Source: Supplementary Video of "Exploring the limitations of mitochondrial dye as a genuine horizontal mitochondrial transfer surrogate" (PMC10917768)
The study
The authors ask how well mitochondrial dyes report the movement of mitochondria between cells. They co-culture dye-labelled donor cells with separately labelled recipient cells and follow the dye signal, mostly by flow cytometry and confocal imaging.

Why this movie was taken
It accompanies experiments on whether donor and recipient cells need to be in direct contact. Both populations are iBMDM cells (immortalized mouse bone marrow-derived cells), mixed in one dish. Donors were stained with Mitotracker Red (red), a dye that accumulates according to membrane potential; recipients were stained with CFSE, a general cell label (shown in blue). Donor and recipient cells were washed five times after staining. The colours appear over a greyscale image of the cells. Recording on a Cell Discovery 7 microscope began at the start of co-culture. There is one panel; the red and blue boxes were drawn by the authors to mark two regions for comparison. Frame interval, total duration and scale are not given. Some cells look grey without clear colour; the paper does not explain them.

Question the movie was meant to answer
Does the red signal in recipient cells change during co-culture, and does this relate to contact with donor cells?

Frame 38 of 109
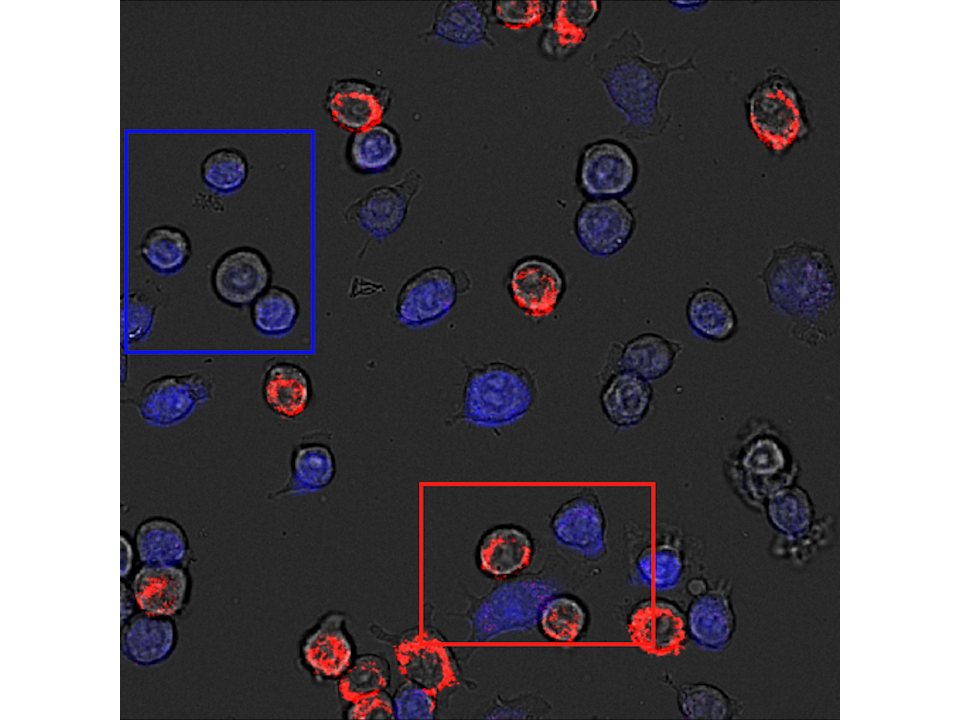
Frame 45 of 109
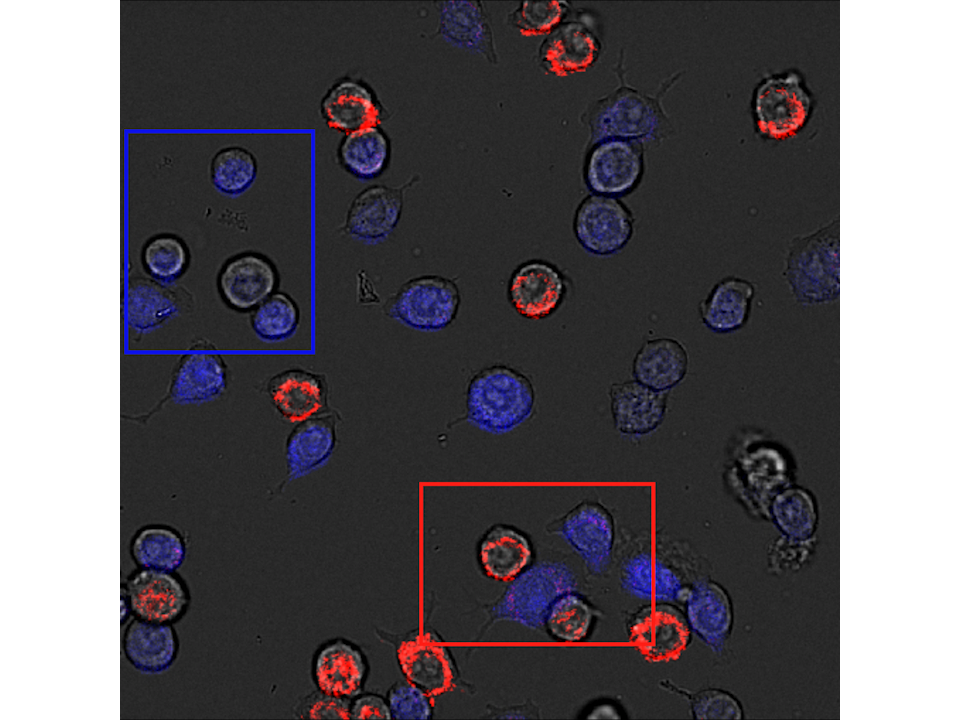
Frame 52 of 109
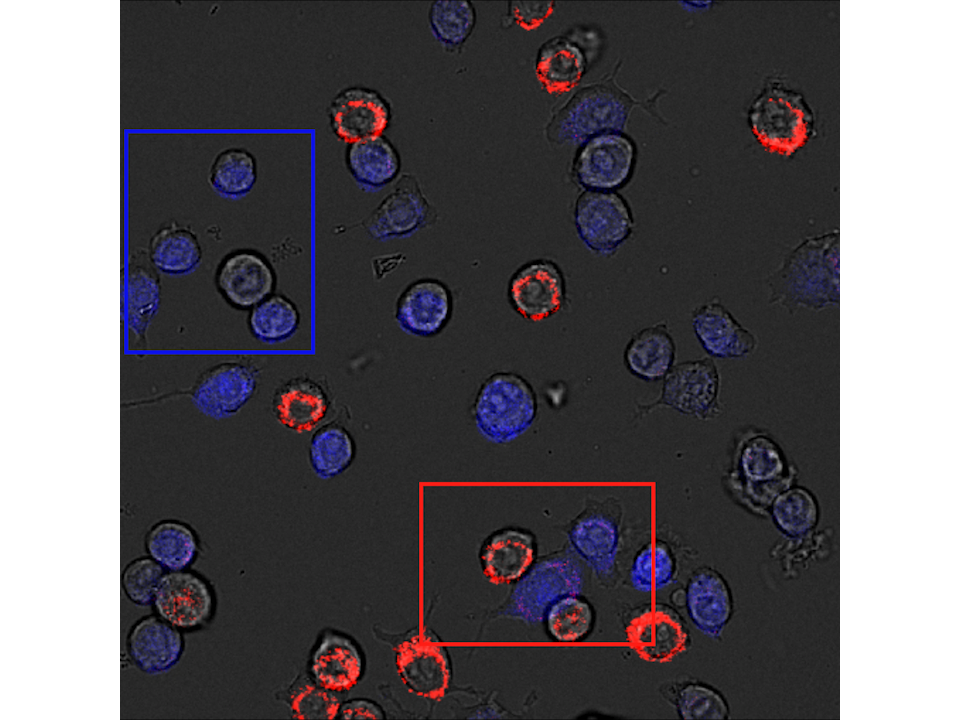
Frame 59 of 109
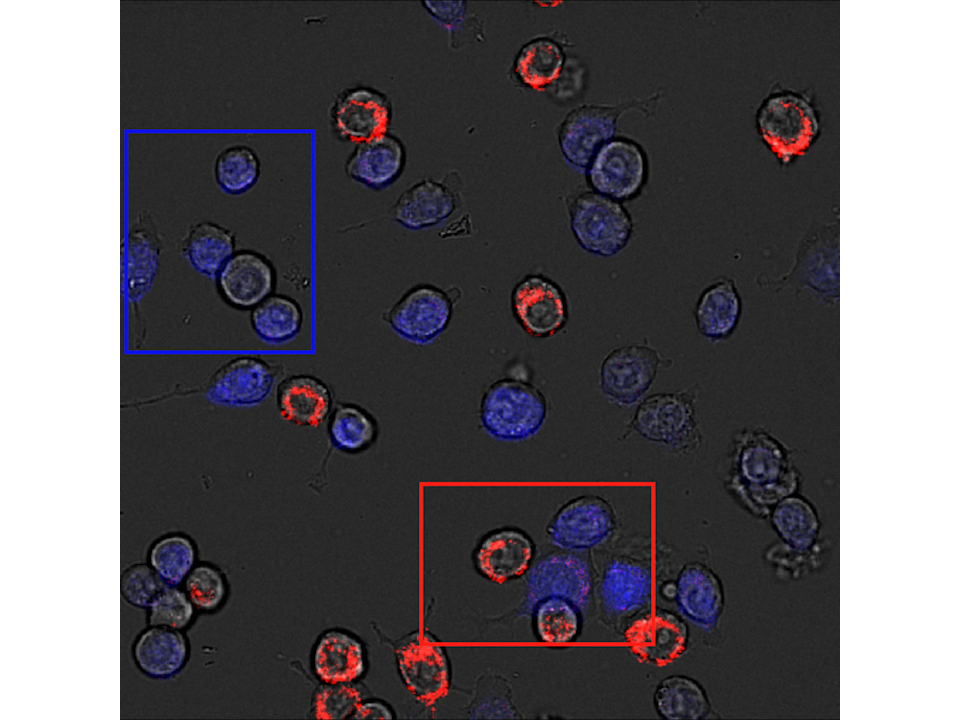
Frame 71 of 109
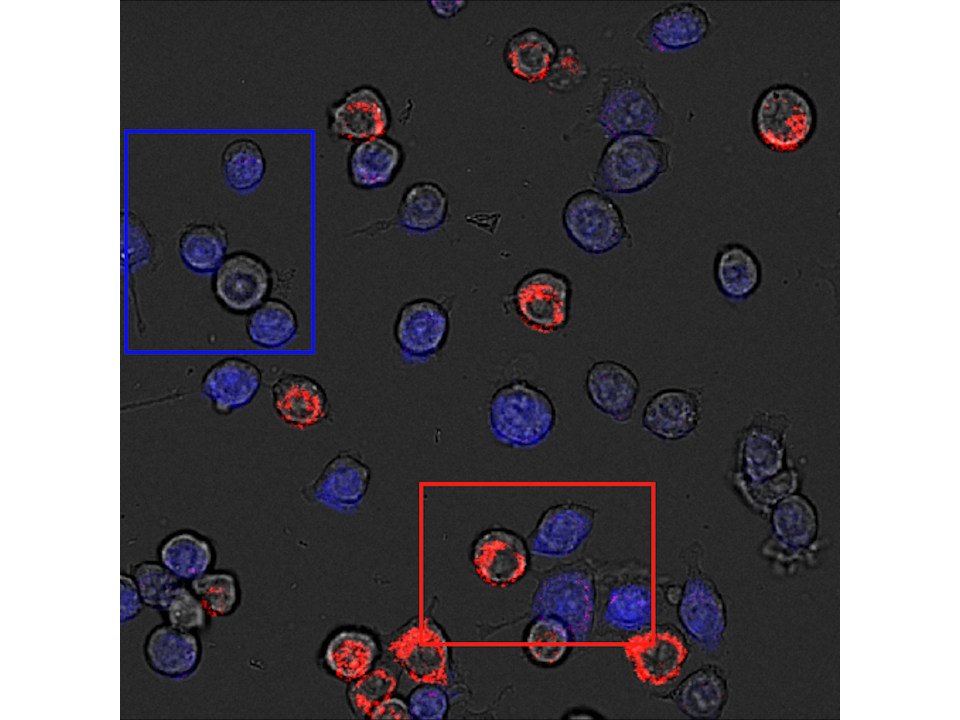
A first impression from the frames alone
MitoTracker specks in recipients tend to gather on the side away from the nearest donor. Frames: the flattened recipient's specks form an arc around the probable nucleus, often on the side away from the large donor. By about frame 71 the recipient under the top donor is labelled mainly on its far side, and the recipient at the uppermost donor carries specks mostly away from that donor. Material handed over at a contact might be expected to appear first at the interface. Inference: the specks probably mark the recipient's own organelles, placed by cell polarity, that captured dye. They could also be cargo moved quickly to a perinuclear compartment. The upper recipient of the lower-left cluster began on its donor-facing side at frames 17-19, so the pattern is not universal.

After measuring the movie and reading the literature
Lopsided dye specks: no proven donor link
Transferred red dye sits lopsidedly in all 24 well-followed recipient cells, but among 12 recipients touching a donor the lean away from it (9 of 12) is small and not distinguishable from chance, and a shift between image layers exaggerates it wherever the donor lies above the cell.

What cannot be tested comes first: the movie has no organelle marker, one focal plane per frame and no other movie, so neither the identity of the specks nor what orients them can be shown.

The first reader proposed that dye specks in recipient macrophages gather away from the nearest donor. The lopsidedness is real: in all 24 recipients followed for at least 20 frames the specks are more off-centre than random clustered pixels (0.22 against 0.05 cell radius), with a steady direction in 12 of the 24.

The link to donors is not established. Of 12 recipients in contact, 9 lean away, but the mean is only 0.05 radius and no different from random orientation (one-sided p=0.16); five threshold and halo settings agree. The test would find a 0.2-radius bias every time and 0.1 in 68% of runs. Some results go the other way. All 30 tracks together lean away (20/30, two-sided p=0.025), and one contact variant reaches one-sided p=0.048. The pooled lean depends largely on three cells, and cells far from donors show a similar lean (14/21, not significant), so contact is not the evident cause.

The named cells disagree. The flattened recipient's specks lie toward the large right donor in 72 of 72 frames and away from two others in 71 of 72, so 'away' depends on the donor chosen. The recipient at the uppermost donor shows no side preference on arrival. The recipient under the top donor is away in 77% of frames but reverses at frames 53-60; an unnamed red-box recipient is away in all frames; the lower-left one is away in only 7%.

Two image faults shaped the impression. Colour lies about 5-10 pixels below the grey outline. Mimicking judgement by outline with a 7-pixel shift makes 12 of 12 recipients below a donor look far-side labelled, but only 1 of 11 above one; contact cells become 6 of 12. Red also drops out in frames 32-37 and returns at 38, so frame 38 is not the onset.

That recipient organelles capture free dye is plausible from work I opened: the source paper's red-cell experiment and PMC13030966, where MitoTracker labels recipient neuronal mitochondria without mitochondrial transfer. Neither, in what I read, measures side.

My conclusion, about 65% likely, is that cell-specific organelle layout with layer misalignment explains the impression in this one field. A small contact-driven lean remains possible (12%). Registered separate channels, a recipient mitochondrial marker and many isolated pairs would decide.

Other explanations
1. Misregistration as a contributor to the reader's impression: size shown and effect tested (12/12 away with donor above, 1/11 with donor below). It cannot alone explain track 13, or the bias of track 40 measured against blue. About 80% as a contributor, about 15% as the whole account. 
2. Contact-driven polarity keeping organelles opposite the donor: for, tracks 13 and 40, 9/12 contact tracks; against, contact mean p=0.16, similar lean in far cells, track 14 opposite. About 12%. 
3. Cargo entering at the contact then moved inward: in a check, among 14 tracks in the first-visible list, near fraction exceeds expectation in 7 and is below in 7, so no consistent first side; speck tracking was not possible. About 8%. 
4. Donor glare in recipient pixels: would bias toward, and changing the halo from 2 to 8 px left the contact mean at -0.048 to -0.044. Under 5%.

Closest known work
PMC13030966 (passages opened): MitoTracker from astrocytes labels mitochondria of adjacent neurons within minutes, colocalizing with neuronal mito-BFP, without donor mitochondrial GFP transfer. Same: dye captured by recipient organelles. Differs: cell types, contact-independent, and no near/far side in passages read. 
PMC10917768 (source, opened): contact-dependent MTR transfer beyond mito-GFP, dye in mitochondria of 293T recipients from red cells. Differs: no side measured. 
PMC4312978, PMC3459186 (not opened, search openings only): T-cell cytoskeleton/MTOC moves toward a contact; a lead only. 
Left as new: only a possible small far-side lean, which this movie does not establish.

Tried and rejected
Segmentation that captured the drawn boxes replaced by box masking. Cross-correlation offset (blue 2 px, red 6 px down) disagrees with the circle fits, which I used because they compare single cells; the true red-to-blue offset is therefore not settled, though subtracting the mean field offset left the contact result unchanged (p=0.08). Frame-38 onset rejected. My earlier wording that specks do not avoid the donor side was too strong given 9/12, and 'often stable' direction is narrowed to 12/24 tracks. Limits: display-scaled RGB, one field, tracks may split or swap (72 merges into 26), donors touch several recipients so tracks are not fully independent, first-visible frames in a check are not always consecutive, a check output cut at track 14.

